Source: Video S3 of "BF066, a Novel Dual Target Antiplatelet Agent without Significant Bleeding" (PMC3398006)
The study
The authors test a new adenosine-derived compound, BF066, on platelets in vitro and on FeCl3-induced thrombosis in living mice, with the established antiplatelet drug clopidogrel (a P2Y12 receptor antagonist) as a comparison.

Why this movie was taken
It is the clopidogrel arm of the mouse thrombosis experiment. A C57BL/6 mouse received clopidogrel (30 mg/kg by mouth, once daily for 2 days) and was injected with calcein-labelled mouse platelets (green). Under anaesthesia, a mesenteric arteriole (70-100 µm diameter chosen) was exposed and imaged by intravital confocal microscopy, 10x objective. The protocol was 1 min of filming, filter paper with 10% FeCl3 on the vessel for 1 min, then filming for another 20 min. Single panel. The printed clock runs from 4:26:51 to 4:44:26 (about 17.5 min); the moment of injury relative to this clock is not stated. Many frames are repeats. Scale bar 250 µm.

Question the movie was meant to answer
How do labelled platelets behave in the arteriole over time in a clopidogrel-treated mouse subjected to FeCl3 injury?

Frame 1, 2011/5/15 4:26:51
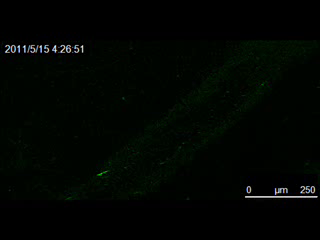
The arteriole carries flowing blood through the mesentery, and its platelets patrol close to an endothelium that normally keeps them quiet with nitric oxide, prostacyclin and ADP-degrading CD39. From other work, FeCl3 injures this lining, and platelets then attach through GPIb-von Willebrand factor and collagen receptors. They release ADP and thromboxane, which recruit more platelets. ADP acts through P2Y1 to start the response and through P2Y12 to sustain activation of integrin αIIbβ3, which binds platelets together through fibrinogen. Clopidogrel's active metabolite, made in the liver, irreversibly blocks P2Y12, so the experiment asks whether platelets that can still stick to the wall build a large, stable thrombus.

At this moment no thrombus is visible. The calcein signal is only a faint haze along the vessel, consistent with labelled platelets passing too quickly to resolve, while unlabelled blood cells and host platelets stay dark. One short, bright streak lies along the vessel margin, with a few weaker specks elsewhere. The streak could be a few platelets held at the wall or a moving platelet smeared during the scan; a single frame cannot decide. Nor can it show whether FeCl3 has already been applied, so this is a low-accumulation starting state rather than a proven pre-injury baseline.

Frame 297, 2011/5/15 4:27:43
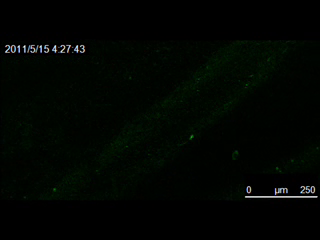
The labelled platelets are still travelling with the blood rather than building on the wall. Over these 52 seconds, streaks and specks appear at different places along the arteriole and are gone by the next sampled moment, about 9 seconds later. The streak I left undecided earlier disappeared this way, so it was a passing or only briefly held platelet or small cluster, not the start of a thrombus. The streaks run parallel to the vessel, as expected if flow smears a moving platelet during the scan.

The calcein haze is slightly stronger along both margins than in the centre. Red cells are known to push platelets outward, which could explain this, though absorption of light by the blood core could too. The compact spot now at one margin may be a platelet tethering, but its persistence is untested.

This quiet lining fits the minute filmed before FeCl3, though the timing remains unproven. If so, it reveals nothing yet about P2Y12 blockade, since little ADP would be driving aggregation.

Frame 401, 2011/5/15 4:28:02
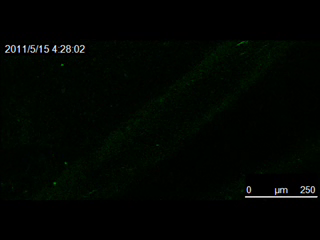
The arteriole is still in its resting state: platelets sweep past an intact-looking, non-adhesive lining. The recording itself marks part of this interval "baseline", which settles the timing I had left open. These are pre-injury platelets, so their failure to accumulate cannot be credited to clopidogrel.

The compact spot I thought might be tethering was gone about 4 seconds later. Platelet streaks keep appearing along the flow axis. One at the wall occupied nearly the same site in two views 3 seconds apart, then vanished; it may be a brief hold or two platelets passing in succession, but it seeded no aggregate.

A few small specks beside and outside the arteriole last for several seconds and shift together, so they move with the mesentery, probably through breathing or gut motion. They could be platelets held in tiny vessels or other fluorescent material; they do not grow.

The label has now gone, but nothing in the vessel yet signals injury.

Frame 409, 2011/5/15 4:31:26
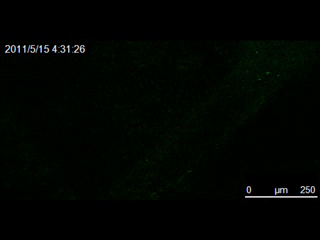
The arteriole has probably been through its FeCl3 exposure by now. The clock jumps nearly three and a half minutes, long enough for the one-minute filter paper, and the vessel returns displaced, as expected after handling, but the application itself is not shown. If so, this is the early response, and the platelets have not built a visible thrombus.

What differs from baseline is a small group of compact calcein spots within the vessel and a broken line of signal along one wall farther along. FeCl3 is known to strip endothelium, in a way that may depend on lysed red cells (PMC4116643), giving platelets something to attach to through GPIb even when P2Y12 is blocked. These could therefore be first adherent platelets or small clusters, but passing platelets looked similar before, so persistence must decide.

The weaker haze probably reflects refocusing, not platelet loss. The sparseness is already notable: the study's untreated arteriole is crowded with bright platelet clusters when its filming resumes. It was also several times brighter before injury, so denser labelling or higher detector gain could account for part of the difference.

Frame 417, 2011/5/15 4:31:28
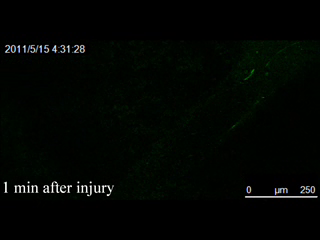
The recording now states "1 min after injury", which confirms my guess about FeCl3. Most labelled platelets are still moving with the blood, but two of the compact spots I proposed as first adherent platelets, toward the far end of the vessel, keep their places and their spacing of about 70 µm over these two seconds. The others have gone. New streaks have appeared, including a bright curved one inside the arteriole and shorter ones along the wall. Their alignment with the vessel suggests smear from moving platelets or small clusters, so the arteriole probably remains open. Two seconds is too short to call the two spots firmly attached, but their fixed spacing is what platelets held on one wall should show.

Brief GPIb-von Willebrand factor contacts could slow platelets without holding them, and blocked P2Y12 would weaken the αIIbβ3 activation needed to stabilise them. That is known biology, not shown here: similar streaks occurred at baseline, so no clopidogrel effect can be read yet.

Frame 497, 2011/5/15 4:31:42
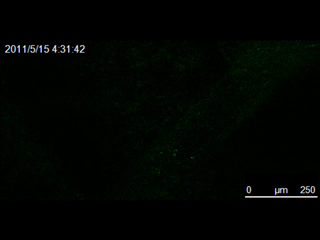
Fourteen seconds on, the injured arteriole still has no growing thrombus, but it is holding a few platelets while the rest turn over. The two spots toward the far end, about 70 µm apart, are still there in view after view and move together with the tissue, though both dim in this last view. This makes them the first good candidates for platelets, or tiny clusters, attached to the wall. Loose groups of small calcein spots elsewhere change in number and arrangement within about two seconds.

Midway along the vessel, one spot recurs near a single site in most views of the last ten or so seconds, amid others that come and go. A platelet may be held there too, although frequent passers make that site harder to read. Many spots look compact rather than streaked, which could mean slower movement, but flow was not measured.

GPIb and collagen receptors can hold single platelets without P2Y12, while poorly sustained αIIbβ3 would deny them followers. An early stage of injury, with little ADP, thromboxane or thrombin built up, could look the same; only longer follow-up can help separate these.

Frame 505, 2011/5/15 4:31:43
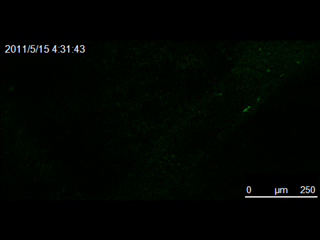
Apart from its few held platelets, the injured arteriole replaces its labelled platelets within a second, with no thrombus growing. The two held spots toward the far end keep their places and are brighter again, so their dimming a second ago was not detachment. Most of the small midway group has gone, so if those platelets touched the wall, the contact was brief. Farther along the vessel, a bright streak now lies just inside one wall, with fainter spots near it and beyond.

The streak runs parallel to the wall and is about 30 µm long, many times a mouse platelet's width. It is therefore either a platelet smeared by flow during the scan, or several platelets travelling or briefly held in a row; its two-part shape allows both. A wall position fits the outward push from red cells, but also early GPIb-mediated rolling on von Willebrand factor. Only its persistence can tell these apart.

Blocked P2Y12 would make such contacts harder to consolidate, but baseline platelets gave similar streaks, so this second shows no drug effect.

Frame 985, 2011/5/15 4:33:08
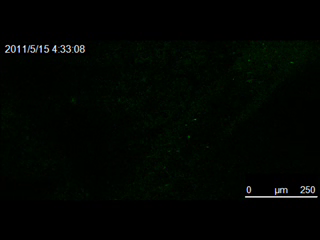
About two and a half minutes after injury, the arteriole is holding a few single platelets or tiny clusters firmly, and none has seeded a growing thrombus. The bright spot toward the far end has been in place since filming resumed, more than 100 seconds, and it shifts with the surrounding tissue as an attached platelet should. Its fainter neighbour stays about 70 µm away. The bright spot fades in this last view but is still at its site, which fits a slip of focus better than detachment.

Midway along the vessel, roughly 0.4 mm away, a third spot keeps a fixed place in about three-quarters of the views, while others around it change. The wall streak was gone at the next view, so it marked passage or brief contact; later streaks vanished likewise.

Adhesion without growth would fit GPIb and collagen receptors still working while P2Y12 blockade weakens ADP-driven recruitment, because P2Y12 signalling stabilises the active form of αIIbβ3 (PMC8619398). The untreated arteriole of the same study already carries clusters along the filmed stretch by this stage, but mild injury or sparse labelling here remains possible.

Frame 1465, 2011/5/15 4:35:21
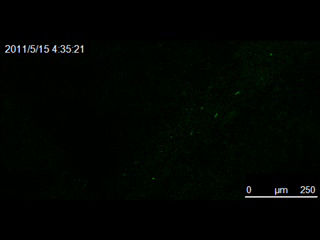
About five minutes after injury, the arteriole shows two platelet behaviours: most labelled platelets keep moving through, while one platelet or small cluster toward the far end stays attached. The bright spot there is at its site in every view over two minutes, and again after the minute-long clock gap. Its wandering of up to about 40 µm follows the tissue, so breathing or gut motion explains it. It has not grown. Its fainter neighbour 70 µm away is seen less often after the gap, and the spot held midway for more than two minutes is not there when filming resumes. That platelet probably let go, though a focus change could hide it.

Nearby, a thin streak roughly 75 µm long ran along the wall and was gone 13 seconds later. One platelet smeared during the scan would explain it, implying that blood still flows. The two shorter streaks farther along the vessel are newly visible.

Adhesion without growth, with some holds ending, fits GPIb or collagen attachment with weakened P2Y12-driven recruitment. Mild injury or sparse labelling could look the same.

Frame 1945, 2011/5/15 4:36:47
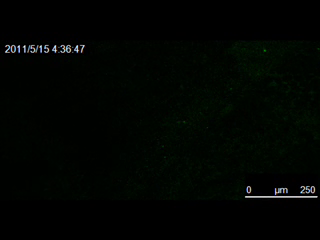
By a little over six minutes after injury, the arteriole still has no growing thrombus, and one platelet or small cluster has now been held toward the far end for more than five minutes. The compact spot appears in every view over these 86 seconds. Its small shifts roughly follow those of a faint patch beside the vessel, so tissue motion explains its wandering and it is attached to the wall. It has not visibly enlarged. The fainter neighbour 70 µm away is now seen only occasionally, so it has detached or left focus.

Elsewhere, platelets keep turning over. About a minute ago a run of spots and short streaks spread along the vessel, and 14 seconds later it had gone. Midway, one spot held its place for about 25 seconds and then disappeared. Fewer are visible now, although tissue texture outside the vessel has emerged, so a focus change may hide some.

A held platelet that recruits no visible neighbours is what weakened ADP–P2Y12 signalling would predict: GPIb and collagen receptors can still anchor it, while αIIbβ3 bonding to newcomers is poorly sustained. Unlabelled host platelets could still be accumulating unseen.

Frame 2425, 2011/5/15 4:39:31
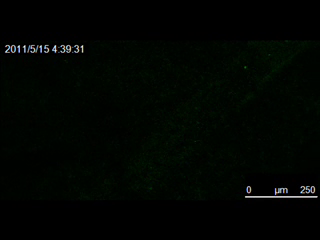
By about nine minutes after injury, the arteriole is still holding single platelets without building a thrombus. The platelet held toward the far end stayed in place until filming broke off at 4:37:08, more than five and a half minutes in all. When filming resumes at 4:38:29 the vessel has shifted, carrying that site just beyond the filmed field, so its fate is unknown.

Midway along the vessel, a bright compact spot then holds one site for about 21 seconds (4:38:35 to 4:38:56), moving less than 10 µm, and is gone in the next view about a second later. So abrupt a loss looks like a platelet or tiny cluster letting go into the flow. Toward the far end, bright elongated signals pass, and another compact spot has held its place for the last 19 seconds, roughly 170 µm along the vessel from where the earlier one must now lie. One wall shows as a steady faint band; it may be a sparse platelet layer, or simply the vessel edge in better focus, and it does not thicken.

Holds that form and end without growth would fit poorly sustained αIIbβ3 bonding under P2Y12 blockade, as would mild injury.

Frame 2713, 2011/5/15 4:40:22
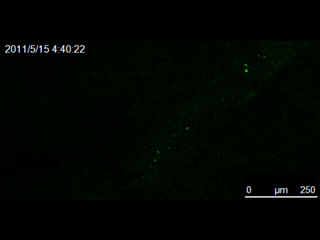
About ten minutes after injury, one patch toward the far end of the arteriole is holding platelets firmly and has captured a newcomer. The compact calcein spot there keeps its site throughout these 51 seconds. At 4:40:06, between two views about a second apart, a second and brighter spot appears about 20 µm away, and the pair then shifts together at constant spacing for 16 seconds, as expected if both ride on the moving vessel wall. The first spot keeps its place and brightness as the second arrives, so the newcomer probably came from the blood rather than splitting from a held cluster.

Elsewhere, platelets still pass as streaks along the vessel, so flow probably continues. Several compact spots now lie midway, but their persistence is untested. The faint wall band has not thickened.

Exposed matrix and von Willebrand factor could anchor neighbouring platelets independently. Because the two are separated rather than stacked, this looks like added wall adhesion more than αIIbβ3-driven aggregation, which would fit P2Y12 blockade, though mild injury remains possible.

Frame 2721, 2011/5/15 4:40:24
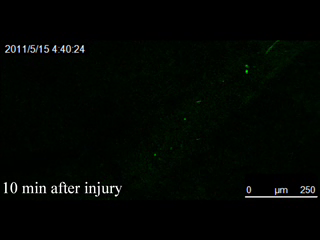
At ten minutes after injury, as the recording now states, the arteriole is holding two platelets or tiny clusters at one patch while other platelets keep passing. The pair toward the far end stays together at constant spacing through these two seconds, supporting wall attachment, but neither member visibly enlarges. Just beyond it, a new streak about 60 µm long runs along the vessel. If this is a platelet smeared by flow during the scan, blood still moves past the patch.

Midway, most of the compact spots I left untested are replaced within a second or two. One site there, though, has shown a spot in every view for about eight seconds, keeping its position relative to the far pair to within about 10 µm, so a platelet is probably held there as well.

GPIb and collagen receptors could hold these platelets, while blocked P2Y12 leaves αIIbβ3 too weakly sustained to keep newcomers. The lack of growth by ten minutes makes early timing a weaker explanation, since the study's untreated arteriole is filled by thrombus at the same label, but mild injury remains possible.

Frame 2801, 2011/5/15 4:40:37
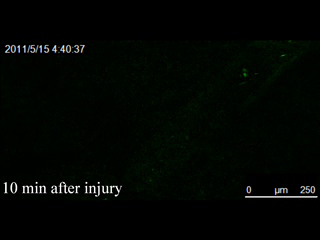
The two held platelets or tiny clusters have stayed on the wall for another 13 seconds, making firm adhesion the best reading, but they have so far recruited no lasting neighbour. The pair keeps its spacing of about 20 µm in every view and drifts only slightly. Other platelets come close: small specks beside it appear and are gone or replaced about two seconds later. One speck has now sat just beside the brighter member for a second, and faint streaks flank the pair; these newest arrivals are untested. The pair's dimmer, softer look now probably reflects a slight focus shift, not platelet loss.

Midway, the probable held spot stayed until about 4:40:35, some 19 seconds in all, and is now gone; the other spots there keep changing, which supports passage or brief contact. Farther along, a short streak recurs near one wall in two views two seconds apart, so a brief hold or successive platelets are both possible.

Holds that end and passing platelets that do not join adherent ones would fit P2Y12 blockade: GPIb and collagen receptors anchor platelets, but weakly sustained αIIbβ3 gives newcomers little grip. Some may pass at a different depth, and mild injury remains possible.

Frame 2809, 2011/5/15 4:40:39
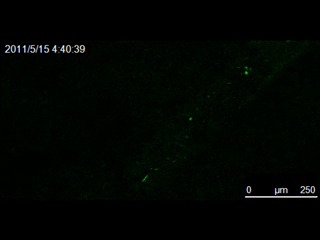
Over these two seconds, the wall-held pair has kept a third, fainter neighbour beside it while other platelets pass. The speck about 15-20 µm to the side of the brighter member has now stayed for about three seconds, so it may be a third platelet touching down on the same patch. The faint streaks that flanked the pair are gone, so those platelets probably passed or touched only briefly. The pair drifts by roughly 10 µm with its spacing nearly kept, as expected if vessel and platelets move together. Its return to sharp, bright spots supports a focus shift as the reason it dimmed, rather than platelet loss.

Elsewhere, a new compact spot lies midway along the vessel, and a streak about 30 µm long, aligned with the vessel, has appeared toward its near end. That streak probably marks a platelet smeared by flow, so blood likely still moves; the spot's persistence is untested. The recurring streak beyond the pair has also gone, which fits passage or a brief hold.

A neighbour beside the pair rather than on top of it suggests wall adhesion more than aggregation, which fits weak αIIbβ3 bonding under P2Y12 blockade, but three seconds cannot show that it is stably held or exclude mild injury.

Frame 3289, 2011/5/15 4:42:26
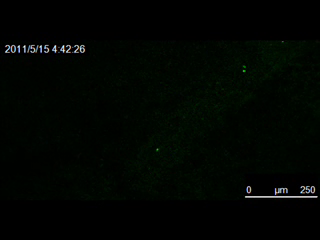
Two platelets or tiny clusters have now stayed on the injured wall for nearly another two minutes, so firm adhesion without growth is the arteriole's clearest behaviour about twelve minutes after injury. The far pair appears in every view at nearly constant spacing, and neither member enlarges. Its faint third neighbour held for about 19 seconds, until filming paused at 4:40:55, and is no longer firmly there when it resumes at 4:41:18: a real but temporary capture.

Elsewhere, platelets kept turning over, with a few short holds. The midway spot I left untested was replaced, but other midway spots kept one place for about 7 seconds around 4:40:50 and about 15 seconds around 4:41:40 before going. A streak about 75 µm long came and went, probably smeared by flow. Toward the near end, the compact spot now present lies close to where one appeared 93 seconds ago, though views between lacked it; an adhesive patch may be recapturing platelets, or this is coincidence.

GPIb and collagen receptors could anchor platelets while P2Y12 blockade weakens the αIIbβ3 bonds that would keep newcomers. Fewer passing platelets are visible now, but focus may contribute, and mild injury remains possible.

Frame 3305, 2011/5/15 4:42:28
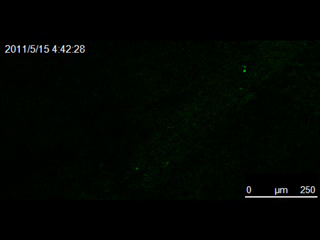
One labelled platelet or tiny cluster appears to be creeping along the arteriole rather than holding to its wall. The compact spot toward the near end is found at three points in line with the vessel over these two seconds, each closer to that end, covering about 95 µm in all. The far pair hardly moves, so tissue motion cannot explain this. I therefore withdraw my suggestion that the spot's site was recapturing platelets.

Roughly 50 µm/s is far below the millimetres per second usual for mesenteric arterioles. If it is one object, it may be rolling on von Willebrand factor through GPIb, whose bonds form and break quickly. Slowed blood, or different platelets passing in sequence, are alternatives.

The anchored pair neither grows nor gains a neighbour; specks within about 60 µm change between views. Rolling without arrest would fit weak αIIbβ3 activation under P2Y12 blockade, but lightly damaged endothelium could produce it too.

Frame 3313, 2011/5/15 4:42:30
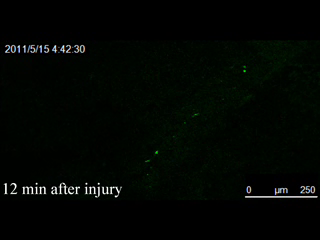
At twelve minutes after injury, as the recording now states, a burst of labelled platelets is passing or briefly touching down in the arteriole while the anchored pair stays unchanged. Within two seconds, several compact spots and streaks about 20 µm long have appeared in a loose file, roughly 230 µm long, along the vessel's midway and near-end stretch. They could be platelets travelling separately, a small cluster breaking up, or a stretch of wall catching several at once; their persistence is untested.

The creeping platelet can no longer be traced. It may have left or be hidden by the label, but the new file along the same path makes separate platelets passing in sequence more plausible than I allowed, so the rolling speed is unreliable.

The far pair keeps its place and spacing, and the speck about 60 µm away is gone. Platelets still arriving without enlarging the pair would fit P2Y12 blockade weakening αIIbβ3-driven recruitment, or mild injury.

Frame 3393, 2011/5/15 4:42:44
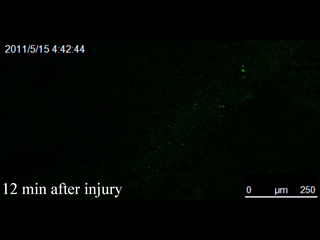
The arteriole still turns over its labelled platelets without building a thrombus. The loose file I left untested cleared within two seconds, so those platelets were passing or only briefly touching the wall rather than being caught along a stretch of it. Later, a bright, lumpy signal about 30 µm long appeared midway and was gone about two seconds afterward. It may have been a small platelet cluster carried by flow, or a bright platelet smeared during the scan; nothing shows it breaking off a thrombus. Thin streaks passing near the far pair suggest that blood still moves.

The pair keeps its site and spacing and neither member enlarges. A faint speck now lies about 25 µm from it, but earlier neighbours did not last. A close doublet near one wall is also untested.

Continued platelet delivery without lasting capture fits αIIbβ3 bonds being poorly sustained under P2Y12 blockade, though mild injury would look the same.

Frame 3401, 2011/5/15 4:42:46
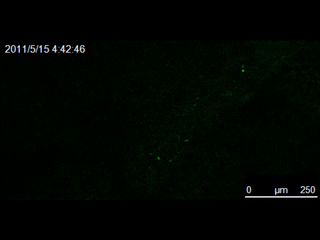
The wall-held pair remains anchored over these two seconds while the labelled platelets around it are exchanged again, so the arteriole still has no growing thrombus. The pair keeps its place and spacing. Its fainter member looks dimmer, which a slight focus change could cause and which does not show platelet loss. The speck beside the pair and the close doublet near the wall, both untested before, are gone, so neither was lasting capture.

Toward the near end, a compact spot and two short streaks have appeared. The longer streak, about 30 µm and aligned with the vessel, is probably a platelet smeared by flow, suggesting that blood still moves there. The compact spot could be a slower or briefly tethered platelet. Midway, a faint speck recurs at nearly its previous site, perhaps a short hold or a replacement.

This turnover again fits anchoring without P2Y12-sustained αIIbβ3 recruitment, but two more seconds cannot exclude mild injury.

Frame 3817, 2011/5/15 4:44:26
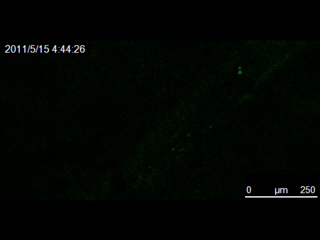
The arteriole ends the recording, about 14 minutes after injury, with two anchored platelets or tiny clusters on its wall and no visible thrombus. The pair has stayed together for more than four minutes; its spacing is nearer 15 µm than the 20 µm I gave. Both members now look broader and dimmer while one vessel wall is clearer, so a focus shift explains this better than growth. Specks come within about 40 µm of it in isolated views, but none keeps its place, so no new neighbour has been captured.

Other platelets kept arriving unevenly. A two-part streak near the wall beyond the pair cleared within 12 seconds, and several streaks toward the near end were later replaced by a few faint spots, so blood probably still flows.

Wall anchoring through GPIb and collagen receptors, without durable αIIbβ3-driven recruitment, is what P2Y12 blockade predicts. The study's untreated arteriole makes the contrast: it carries large thrombi by 5.5 minutes and is filled by 10 to 12. One vessel against another still cannot prove the cause, because that vessel was far brighter at baseline, injury here may have been milder, and unlabelled platelets are invisible.

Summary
An intact arteriole keeps platelets from sticking. FeCl3 is known to strip the lining (PMC4116643), letting platelets attach through GPIb and collagen receptors, while ADP acting on P2Y12 stabilises the active αIIbβ3 (PMC8619398) that builds a thrombus. Clopidogrel blocks P2Y12.

Before injury (4:26:51 to about 4:28:02), labelled platelets passed as haze and brief streaks without accumulating. Filming resumed at 4:31:26, and a label marked one minute after injury at 4:31:28. From that first view a few platelets or tiny clusters were already held. One toward the far end stayed, moving with the tissue, until filming broke off at 4:37:08; a fainter neighbour 70 µm away faded over about four minutes, and one midway was held for over two minutes. After the gap the first site lay outside the field. A midway spot then held for 21 seconds and abruptly let go. A different far-end site held a platelet from about 4:39:12 and captured a second at 4:40:06. This pair remained until 4:44:26, about fourteen minutes after injury, without growth; a faint third neighbour stayed about 19 seconds or slightly more. Most other platelets passed, so blood probably still flowed. No visible thrombus formed.

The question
In this clopidogrel-treated arteriole, labelled platelets mostly passed by, a few adhered for seconds to minutes, and none built a visible thrombus within about fourteen minutes of injury. The study's untreated arteriole is crowded with clusters at its one-minute label, carries large thrombi by 5.5 minutes and is filled by 10 to 12. The answer is clear for labelled platelets but partial overall: the twenty-minute protocol is not fully shown, and focus shifts and clock gaps occur. Views at 4:26:51 (baseline), 4:31:42 (held and passing spots), 4:38:35 to 4:38:56 (a hold that ends), 4:40:06 (capture) and 4:44:26 (the pair, no thrombus) show it best. The result fits P2Y12 blockade. However, the untreated vessel was about four times brighter at baseline, and single vessels are being compared, so sparse labelling, lower gain or milder injury may exaggerate the contrast.

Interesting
First, single platelets stayed for four to nearly six minutes without growing, while others let go after about 20 seconds. Anchoring may survive P2Y12 blockade while recruitment fails. I am confident of persistence, but not of mechanism. Blocking GPIb or collagen receptor GPVI, and staining all platelets and active αIIbβ3, would test it.

Second, far fewer platelets adhered here than in the study's BF066-treated arteriole, whose wall carries many small spots without a large thrombus. P2Y12 blockade should spare first adhesion, so milder injury or fewer labelled platelets here is a real possibility; alternatively, the two drugs act at different steps. Confidence is low, since baselines differed. Counting all platelets with a second label, and measuring endothelial loss, would test it.

Third, the holds occurred at separate places: two far-end sites roughly 170 µm apart and several midway. This hints at scattered patches of exposed matrix or von Willebrand factor rather than one sticky spot. Confidence is moderate for the separate sites, low for the cause. Labelling von Willebrand factor, collagen and endothelium, with three-dimensional imaging, would test it.

